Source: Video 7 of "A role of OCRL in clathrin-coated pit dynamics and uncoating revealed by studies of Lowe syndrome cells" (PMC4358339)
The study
Lowe syndrome is caused by mutations in OCRL, an inositol 5-phosphatase that removes a phosphate from the membrane lipid PI(4,5)P2. The authors compare cultured human dermal fibroblasts from a patient, which lack OCRL, with control fibroblasts, and ask what OCRL does in clathrin-mediated endocytosis and in the organisation of actin.

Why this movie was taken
It is part of a set in which endocytic proteins are filmed together with actin in patient cells. One live patient fibroblast expresses GFP-SNX9 (an endocytic adaptor known to bind clathrin and to link late-stage coated pits to actin polymerisation) and mCherry-CH-Utrophin (labelled UTR-Cherry, a probe that binds F-actin). Left panel: GFP-SNX9, inverted so that signal is dark. Middle: UTR-Cherry, also inverted. Right: merge, SNX9 green, F-actin red, overlap yellow. Probably spinning-disc confocal. The printed clock runs from 00:00 to 04:36 (min:s) over 70 frames, about 4 s apart. A scale bar is drawn; its length is not stated. No control cell or drug treatment is shown.

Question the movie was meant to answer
Where is SNX9 relative to F-actin structures in a patient cell, and how do the two signals behave relative to each other over time?

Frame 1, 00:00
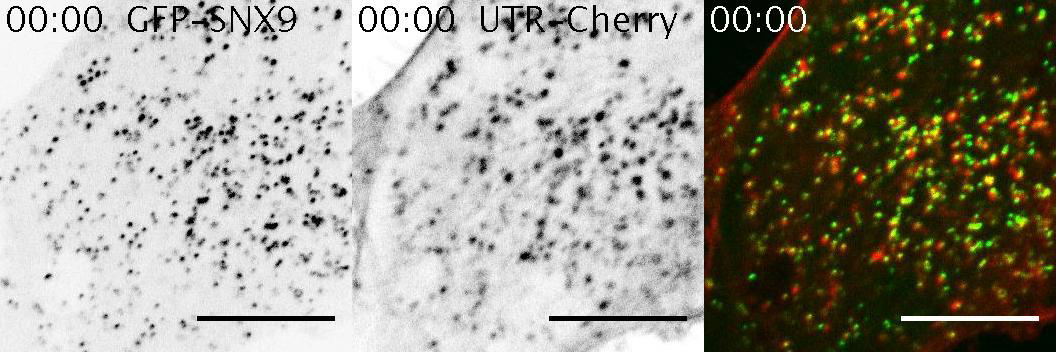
This patient fibroblast has organised much of its visible F-actin into discrete foci, many of them on or right beside SNX9 spots, with few obvious stress fibres in this area. In other cells, PI(4,5)P2 recruits clathrin adaptors to the plasma membrane, and SNX9 joins late, binding phosphoinositides, clathrin and dynamin through its various domains and stimulating N-WASP and Arp2/3 to build branched actin that helps the neck narrow and the vesicle leave. OCRL normally arrives around scission and removes the 5-phosphate, so the fresh vesicle can shed its coat and stop nucleating actin. Without OCRL, PI(4,5)P2 might persist and hold SNX9 and the actin machinery on pits or vesicles; the movie can test whether the two signals stay together.

GFP-SNX9 marks hundreds of puncta, densest away from the cell margin. Utrophin-labelled F-actin is often coincident or slightly offset, as expected if actin grows from one side of a coated structure, although movement between exposures could also separate them. Some puncta carry only one marker, perhaps at different stages. The cell edge has F-actin but little SNX9, so the pairing is not general to all actin. One frame cannot separate pits from detached vesicles, and without a control cell the abundance cannot be pinned on OCRL loss.

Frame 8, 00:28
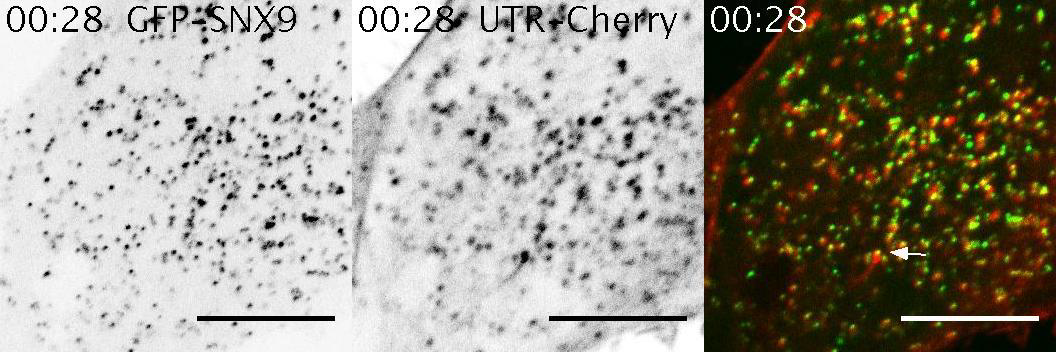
The patient cell has built an actin comet: a coated structure, probably a vesicle, appears to be pushed through the cytoplasm by actin polymerising behind it. At 00:12 a distinct SNX9 spot has a new F-actin focus on its rear side; by 00:20 the spot has advanced about a seventh of the scale bar and the actin has drawn out into a streak behind it. There it reaches an F-actin focus and SNX9 puncta that were present from the start, and almost stops. By 00:28 the tail is a faint strand fading in place, with compact F-actin left at the front, so assembly has probably slowed while older filaments disassemble. Whether the older focus blocked the vesicle is unclear.

This polarity fits SNX9 promoting N-WASP and Arp2/3 nucleation at the membrane, and directed movement favours a detached vesicle over an anchored pit. In other cells, overexpressing the kinase that makes PI(4,5)P2 induces similar comets (PMC3236215), so lipid left by OCRL loss is a plausible cause, untested here.

Elsewhere, many SNX9 spots stay put while neighbouring F-actin foci brighten, fade or shift, so most pairs are not travelling as comets.

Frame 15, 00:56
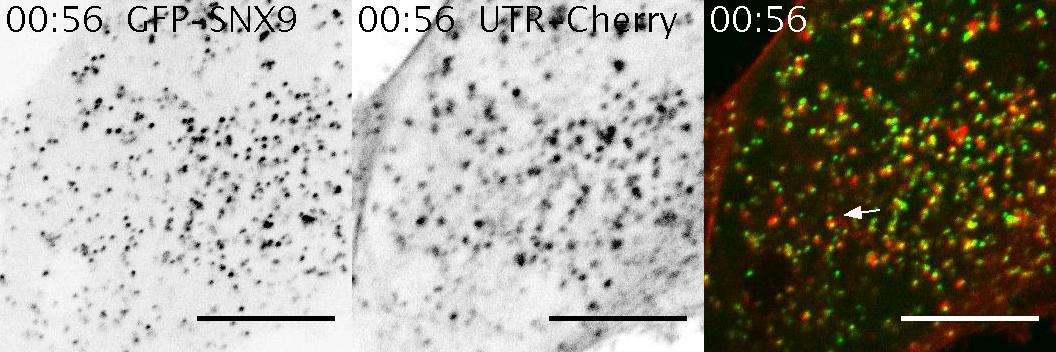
The comet restarts, or a second one launches from the same actin patch: by 00:36 F-actin extends from the patch with a faint SNX9 spot at its front, and by 00:40 it is a solid rod. By 00:48 the tail has bent into a thinner arc, whose SNX9 tip can no longer be told from neighbouring puncta, and it is nearly gone by 00:56. The stall at 00:28 was therefore probably a pause or change of direction, not the end of activity at this site.

Filaments probably assemble behind the SNX9-bearing membrane and stay roughly in place as it moves on, so the fading arc records its path. Its loss within about 15 s implies fast disassembly, perhaps by cofilin. An SNX9-positive focus remains at the launch site. Beyond the arc, the arrow at 00:56 marks a compact F-actin focus that has appeared within one exposure on an SNX9 spot already standing there, so SNX9 preceded actin at this site.

Elsewhere, an F-actin focus grows into a curved, then forked body; no bright SNX9 spot travels at its tip, although it runs up against stationary SNX9 puncta, so strong assembly need not track SNX9 abundance. Most SNX9 puncta barely move.

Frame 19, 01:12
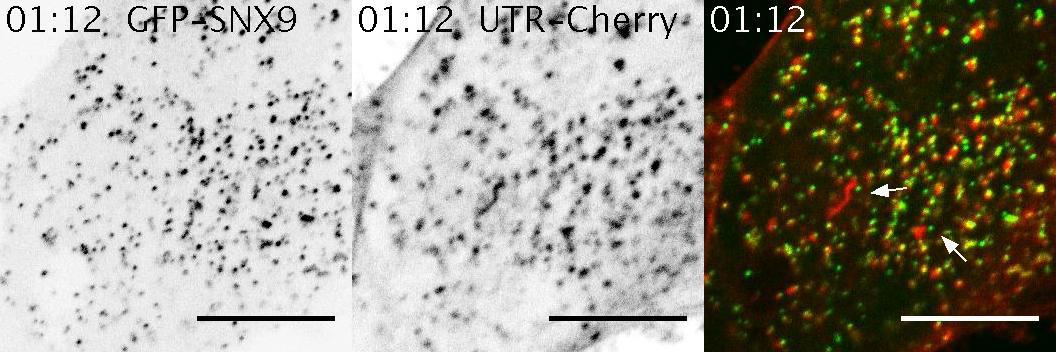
The pair marked at 00:56 grows into the clearest comet so far, with the patient cell assembling actin behind a small SNX9-bearing structure, probably a vesicle, and driving it forward. SNX9 already sat on one side of the F-actin focus, so polarity was present before the tail lengthened. From 01:00 to 01:08 the tail extends toward that side, with SNX9 at or just ahead of its tip, then bends by 01:12 as the spot veers. The spot covers roughly a third of the scale bar in 16 s.

The tail's rear stays nearly fixed and dims, strengthening the idea that filaments remain behind while new ones form near the membrane. SNX9 stays at the tip rather than coating the tail, suggesting that it binds the cargo membrane; another SNX9 spot remains near the rear.

A second focus swells into an F-actin wedge with SNX9 beside it by 01:12, possibly another comet starting. The forked F-actin body breaks up and largely fades, while most SNX9 puncta barely move.

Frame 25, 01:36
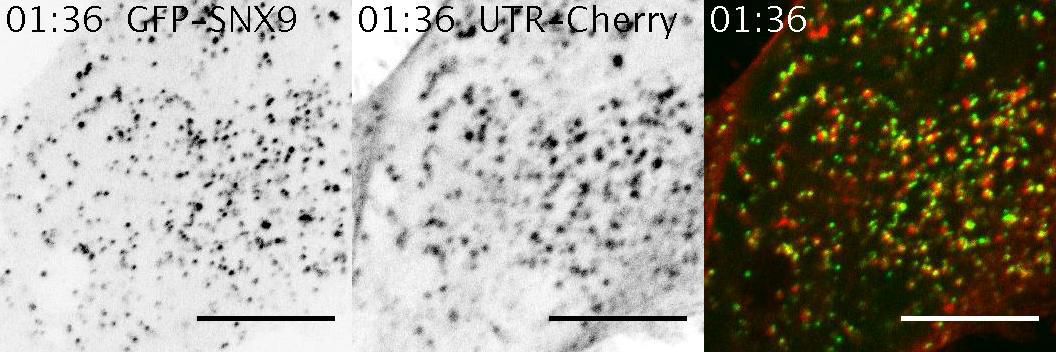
The first comet turns back on itself while the wedge launches as a second comet, and both actin tails are then dismantled. By 01:16 the first tail's front hooks round, and by 01:20 it has closed into a small loop, with only weak SNX9 traceable near its leading part. An off-centre push on a small vesicle could produce such a turn.

From 01:12 to 01:20 the second comet lengthens toward its SNX9 spot while its rear stays almost fixed, so the earlier suspicion about the wedge was right. Its spot advances about an eighth of the scale bar in 8 s, then stalls by 01:24 as the tail thins.

The loop dims largely in place and is barely visible by 01:36; the straight tail is lost by about 01:32. This suggests severing and depolymerisation along the tails once assembly slows, though focus drift could contribute. Most SNX9 puncta persist nearby, and a new F-actin patch near the upper cell margin shows little SNX9.

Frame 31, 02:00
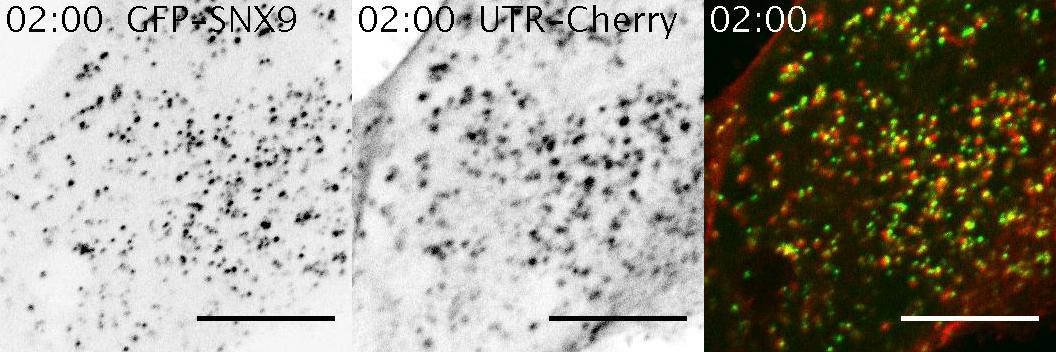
The patient cell launches two more SNX9-tipped comets, neither marked by an arrow. Near the upper margin, SNX9 sits on the margin-facing side of a large F-actin focus at 01:36 and stands clear of it at 01:40, and the actin then lengthens after it. Other SNX9 spots hide the tip at 01:44–01:48, but by 01:52 one bright SNX9 spot leads a fresh F-actin arc sideways, most simply the same vesicle after a turn. By 02:00 it is about a quarter of the scale bar from its start and the launch focus is almost gone. Deeper in the cell, toward the lower edge, a faint SNX9 spot runs ahead of a new F-actin streak from 01:36 to 01:48, covering about a seventh of the scale bar, before both fade. Both cases repeat the earlier order: SNX9 in front, filaments left behind and lost.

In the dense central region, another focus elongates sideways and then splits into separate foci, which could be a short push or neighbouring sites firing in succession. Near the upper-left margin, a cluster of SNX9 spots is present before F-actin strengthens there from about 01:52, consistent with SNX9-bearing membrane promoting nucleation. F-actin also builds at the lower cell edge without matching SNX9, probably by a separate protrusive or cortical process. Most SNX9 puncta hold position while nearby actin fluctuates.

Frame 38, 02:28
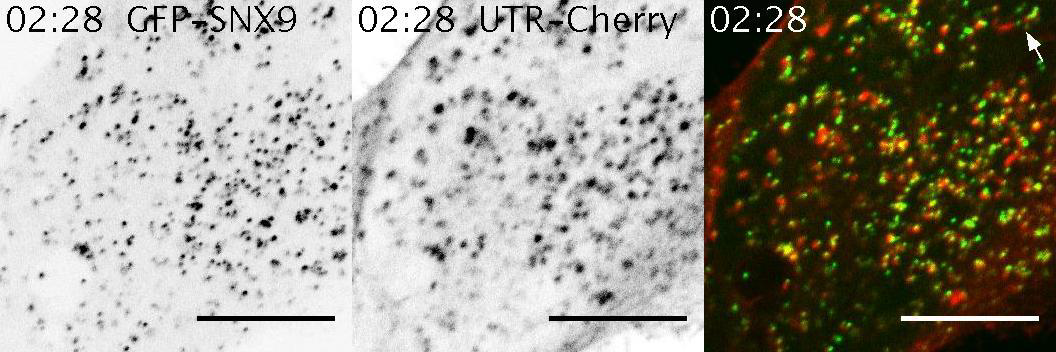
The patient cell launches another comet near its upper margin, again tipped by SNX9. At 02:08 a small SNX9 spot coincides with weak F-actin; by 02:16 the actin has strengthened and SNX9 has slid out ahead of it, and by 02:28 the actin is a short streak behind the spot. The spot dims at times but can be followed. It covers about a fifth of the scale bar in 20 s, roughly half the speed of the 01:12 comet and mostly after 02:16, as if assembly first had to build enough push.

Actin also accumulates in place. In the left-central region, F-actin on a cluster of five or six SNX9 puncta strengthens from 02:08 and merges into a dense patch by about 02:20; SNX9 there dims slightly as actin peaks, so the two amounts do not rise together. From 02:20 one SNX9 spot edges from this patch toward the upper margin with actin extending after it, probably a slow push. Another focus brightens near the lower edge from 02:16 with SNX9 only on its flank, so other nucleation-promoting factors may contribute. In the dense central field, a focus becomes a short rod by 02:24–02:28, with SNX9 nearby, possibly a starting comet. Most SNX9 puncta hold position.

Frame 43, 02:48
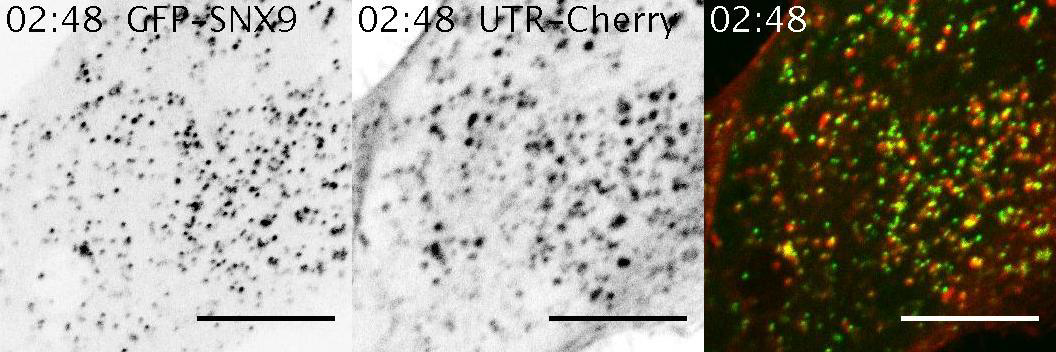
The patient cell brings the marked comet to a halt among other SNX9 puncta but keeps building actin there. By 02:32–02:36 the comet's SNX9 spot joins a row of SNX9 puncta near the upper margin, and F-actin where they meet nearly doubles in brightness between 02:28 and 02:44 into a compact focus, while the streak behind fades and is lost by 02:48. Assembly therefore outlasts travel at the front, perhaps because the vesicle is held, or because the row nucleates its own actin; the tail is dismantled regardless.

The dense left-central patch loosens. One part is carried slowly toward the upper margin behind its SNX9 spot, about a tenth of the scale bar from 02:20 to 02:36, leaving a second focus behind, and the patch's diffuse side lobe fades in place by 02:44. The merged patch was thus part crowded nucleation and part slow comet. Nearer the cell margin, an SNX9 spot leaves another F-actin focus between 02:40 and 02:48, with a short actin extension behind it.

In the dense central field, F-actin strengthens between 02:40 and 02:48 on an SNX9 clump already there, again consistent with SNX9-bearing membrane promoting assembly. Near the lower edge, the large focus shrinks into smaller ones as another brightens nearby. Most SNX9 puncta stay put.

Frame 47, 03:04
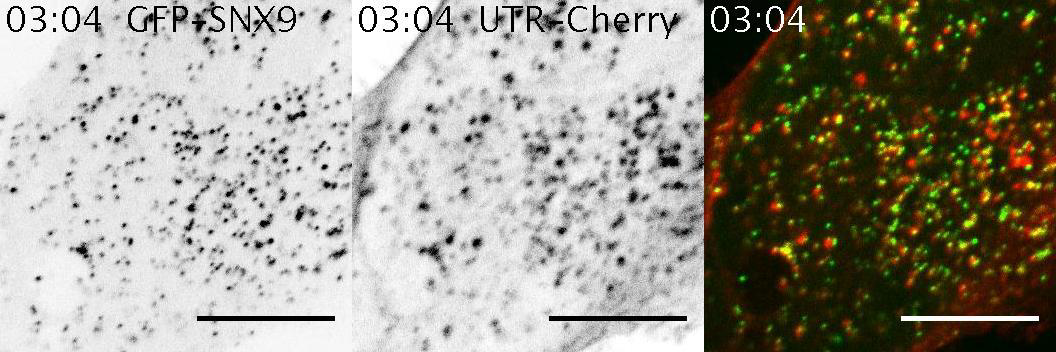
The patient cell drives a slow comet inward from the focus near the left cell margin: the SNX9 spot that left it by 02:48 moves about a tenth of the scale bar by 03:00, with F-actin as a faint bent streak behind it, and closes on a stationary SNX9 punctum. The same polarity therefore holds at low speed, when the tail stays thin.

A compact F-actin focus farther in from the upper margin strengthens from 02:48 to 02:56 and then largely holds position, with little SNX9 on it, suggesting that SNX9 abundance alone does not set actin output. At the far side of the dense field, another focus stretches into a short streak between 02:52 and 03:00 without travelling, possibly a brief or stalled push.

By 03:04 two large central foci have shrunk, one leaving a short rod, and an actin-rich patch has appeared nearby with SNX9 mainly at its edges. Both markers change in that single step about as much as they usually do in 24 s, so a recording gap is likely, and neither the comet's fate nor turnover rates should be read from it. The left-central SNX9 cluster persists while actin around it loosens.

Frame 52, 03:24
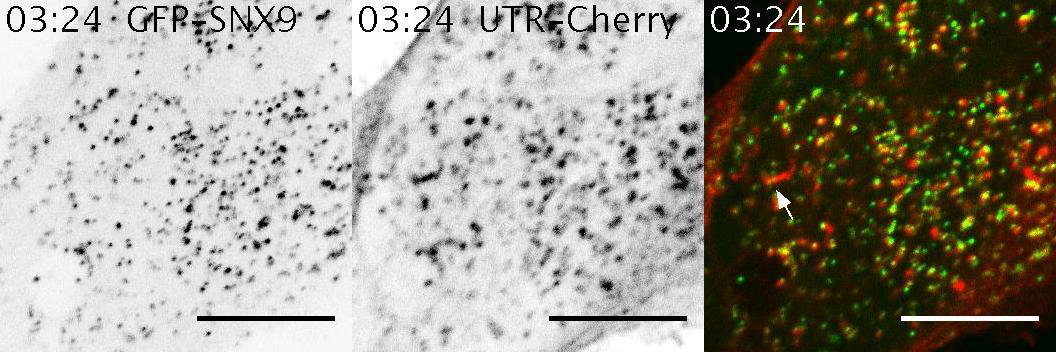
The patient cell launches a well-resolved comet, and here SNX9 appears to come first: a faint SNX9 spot marked at 03:08 has almost no F-actin, by 03:12 a brighter spot close by has a small actin focus against it, and by 03:16 a streak trails behind with SNX9 at its leading tip. This order supports SNX9-bearing membrane, probably a vesicle, recruiting N-WASP and Arp2/3 rather than SNX9 arriving on existing actin, though a vesicle rising into focus could look similar at the first step. The tip then swings sideways, and by 03:20 the spot has covered roughly a fifth of the scale bar. By 03:24 it leaves a curved tail whose older end is fainter, and its front meets other SNX9 and F-actin, so tip identity is less certain.

Closer to the cell margin, a compact F-actin focus stretches into a curved streak by 03:16 and largely fades by 03:24, without a securely followed SNX9 tip. Across the dense field, a large actin wedge extends obliquely behind an SNX9 spot, which advances about a tenth of the scale bar between 03:04 and 03:16 and then reaches a brighter SNX9 clump, where the push ends. Most SNX9 puncta hold position.

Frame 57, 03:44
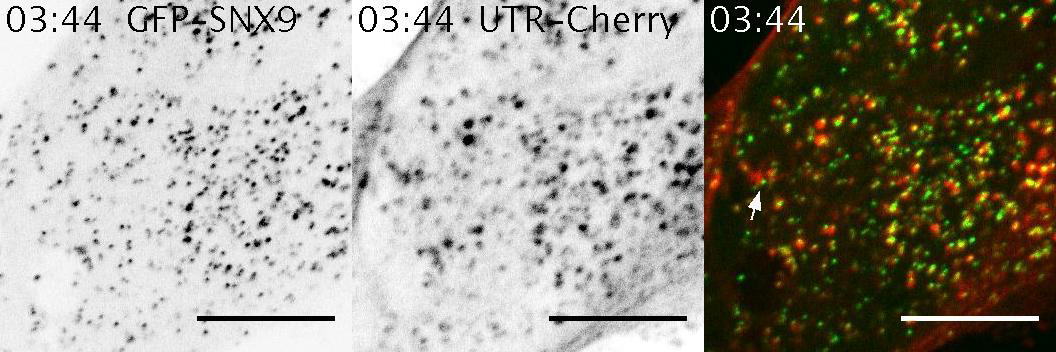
The patient cell retires one comet and launches another beside it, pointed inward from the margin. The 03:24 comet barely advances by 03:28, then its tail thins in place to a faint strand by 03:36, consistent with disassembly outlasting assembly.

By 03:32 a compact F-actin focus has appeared between that tail and the cell margin, with an SNX9 spot already on its inner side. By 03:36 the focus has lengthened into a rod toward SNX9, and the spot has made most of its advance, which is only about a tenth of the scale bar by 03:44. The rod's rear stays put and fades while actin persists beside SNX9, again suggesting new filaments form near the membrane; a second, weaker SNX9 spot lies on the rear focus by 03:44. The front runs into the older tail by 03:40, so crowding or filament entanglement may explain the slowing.

Two neighbouring actin foci in the upper cell strengthen without travelling, and a large one near the lower edge fades; most SNX9 puncta stay put.

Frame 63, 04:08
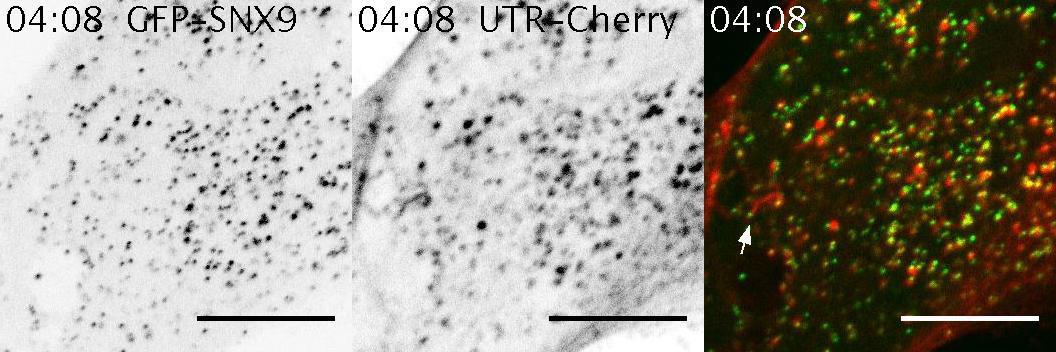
The patient cell sends two SNX9-tipped comets from one site, one of which makes a hairpin turn. The marked SNX9 spot advances inward again by 03:48, pauses, then veers; by 04:00 the F-actin tail is hooked, with SNX9 on its outward-facing limb. From 03:56 to 04:08 the spot covers about a quarter of the scale bar, leaving a curved actin tail behind it. The earlier slowing was therefore a pause before a turn, perhaps because crowding deflected the vesicle or actin pushed it off-centre. SNX9 staying at the leading tip through the reversal strongly suggests that it marks the moving membrane and that propulsion follows the site of assembly, not a fixed track.

Meanwhile the launch focus brightens and the second SNX9 spot leaves it in the opposite direction, covering about a sixth of the scale bar from 03:44 to 03:52 with F-actin drawn out behind. By 03:56 the streak reaches the cell margin, where SNX9 is no longer distinct and cortical F-actin has brightened; the streak then fades by 04:08. The vesicle may have met the cortex there.

Deeper in the cell, a compact actin focus strengthens with only weak SNX9 on its flank, while most SNX9 puncta stay put.

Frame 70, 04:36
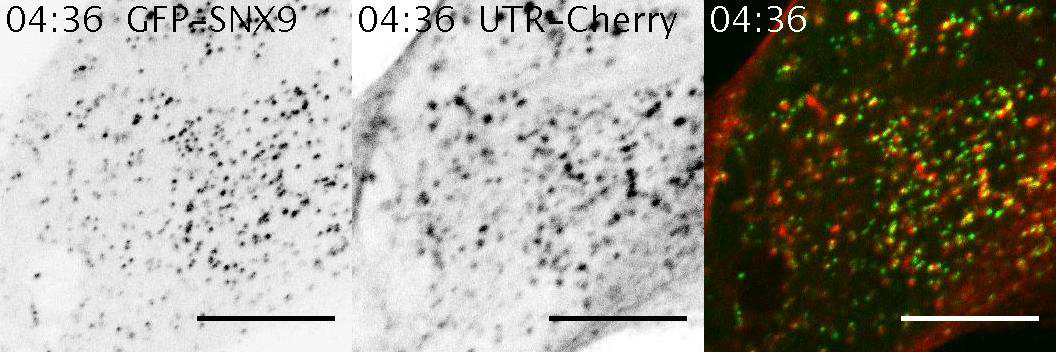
The patient cell steers the same comet through two more turns before it runs down. Its SNX9 spot swings inward after 04:08, covers about a sixth of the scale bar by 04:16 with a new F-actin rod forming behind it, and keeps that speed to 04:24, when it turns again, toward the lower cell edge. The old hooked tail fades. Only then does it slow: by 04:28–04:32 a compact actin focus sits behind SNX9, and by 04:36 the spot is no longer distinct. SNX9 keeping the front through every turn supports actin assembling at a moving membrane, probably a vesicle, though no membrane or cargo marker confirms that. Late SNX9 loss could mean coat release or leaving focus.

Nearer the upper margin, one of the previously stationary foci becomes a slower, broader comet. SNX9 lies at its leading end from 04:08, moves about a sixth of the scale bar by 04:28 and bends its path from about 04:20, while F-actin stretches behind it; the tip is then lost in a row of SNX9 spots. A thick tail thus does not mean faster movement.

Most SNX9 puncta still hold position, so comets remain a minority, and without a control cell in this movie their link to OCRL loss stays untested here.

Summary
This patient fibroblast keeps many small sites of actin assembly, often on or beside SNX9 puncta, and repeatedly turns a few into motile comets. At 00:00, SNX9 and F-actin foci already overlap or sit side by side. Most SNX9 puncta then hold position while neighbouring actin brightens, fades or shifts. Comets appear in a minority: from 00:12, at 01:00–01:20, in two places at 01:36–02:00, at 02:08–02:36, and at 03:08–03:24, then from one site in two directions after 03:32. SNX9 leads and filaments form behind it, while the older tail fades in place. SNX9-bearing membrane, probably a vesicle, therefore appears to be pushed by new actin, plausibly through N-WASP and Arp2/3. Lipid left unhydrolysed without OCRL is a likely cause: elsewhere, PI(4,5)P2 kinase overexpression induces comets (PMC3236215), and OCRL-null epithelial cells form comets headed by endogenous SNX9 that OCRL re-expression abolishes (PMC5674896). This movie tests neither lipid nor control.

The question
Location is clear: over half of SNX9 puncta have an F-actin focus on or beside them, about three times chance, and on resolved comets SNX9 sits at the front (01:00–01:12, 01:52–02:00, 03:44–03:52, 03:56–04:32). Timing is less secure: SNX9 stands before actin at two launch sites (00:52–00:56, 03:08–03:12), then both move together and the tail disappears. SNX9 sites outlast actin foci only modestly; over 24 s about 67% and 58% respectively can be followed. The movie cannot show whether SNX9 is required, whether the tips are detached vesicles, or whether OCRL loss causes the behaviour. In a companion movie from this study, elongated actin structures arose roughly ten times as often in a patient as in a control cell, one cell each and without SNX9.

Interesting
First, comets turn sharply, looping at 01:16–01:20 and turning three times at 03:52–04:24. Off-centre assembly on a small vesicle, or obstruction, could explain this. The turns are clear but the cause is a guess; fast three-dimensional imaging with membrane and microtubule markers would help.

Second, some strong actin foci carry little SNX9 (near the upper margin at 01:36, farther in at 02:56). Other nucleation-promoting factors may drive them, or SNX9 may have left already. I am moderately sure, since focus and expression matter; imaging N-WASP, Arp2/3 and endogenous SNX9, with SNX9 knockdown, would test it.

Third, tails vanish within about 15 s (00:16–00:32, 00:40–00:56, 01:20–01:36) while actin foci continue elsewhere. Tail disassembly may thus work well even if assembly is excessive. Fading in place is well supported, though defocus may contribute; photoactivatable actin, cofilin depletion and an OCRL-rescued control would test it.

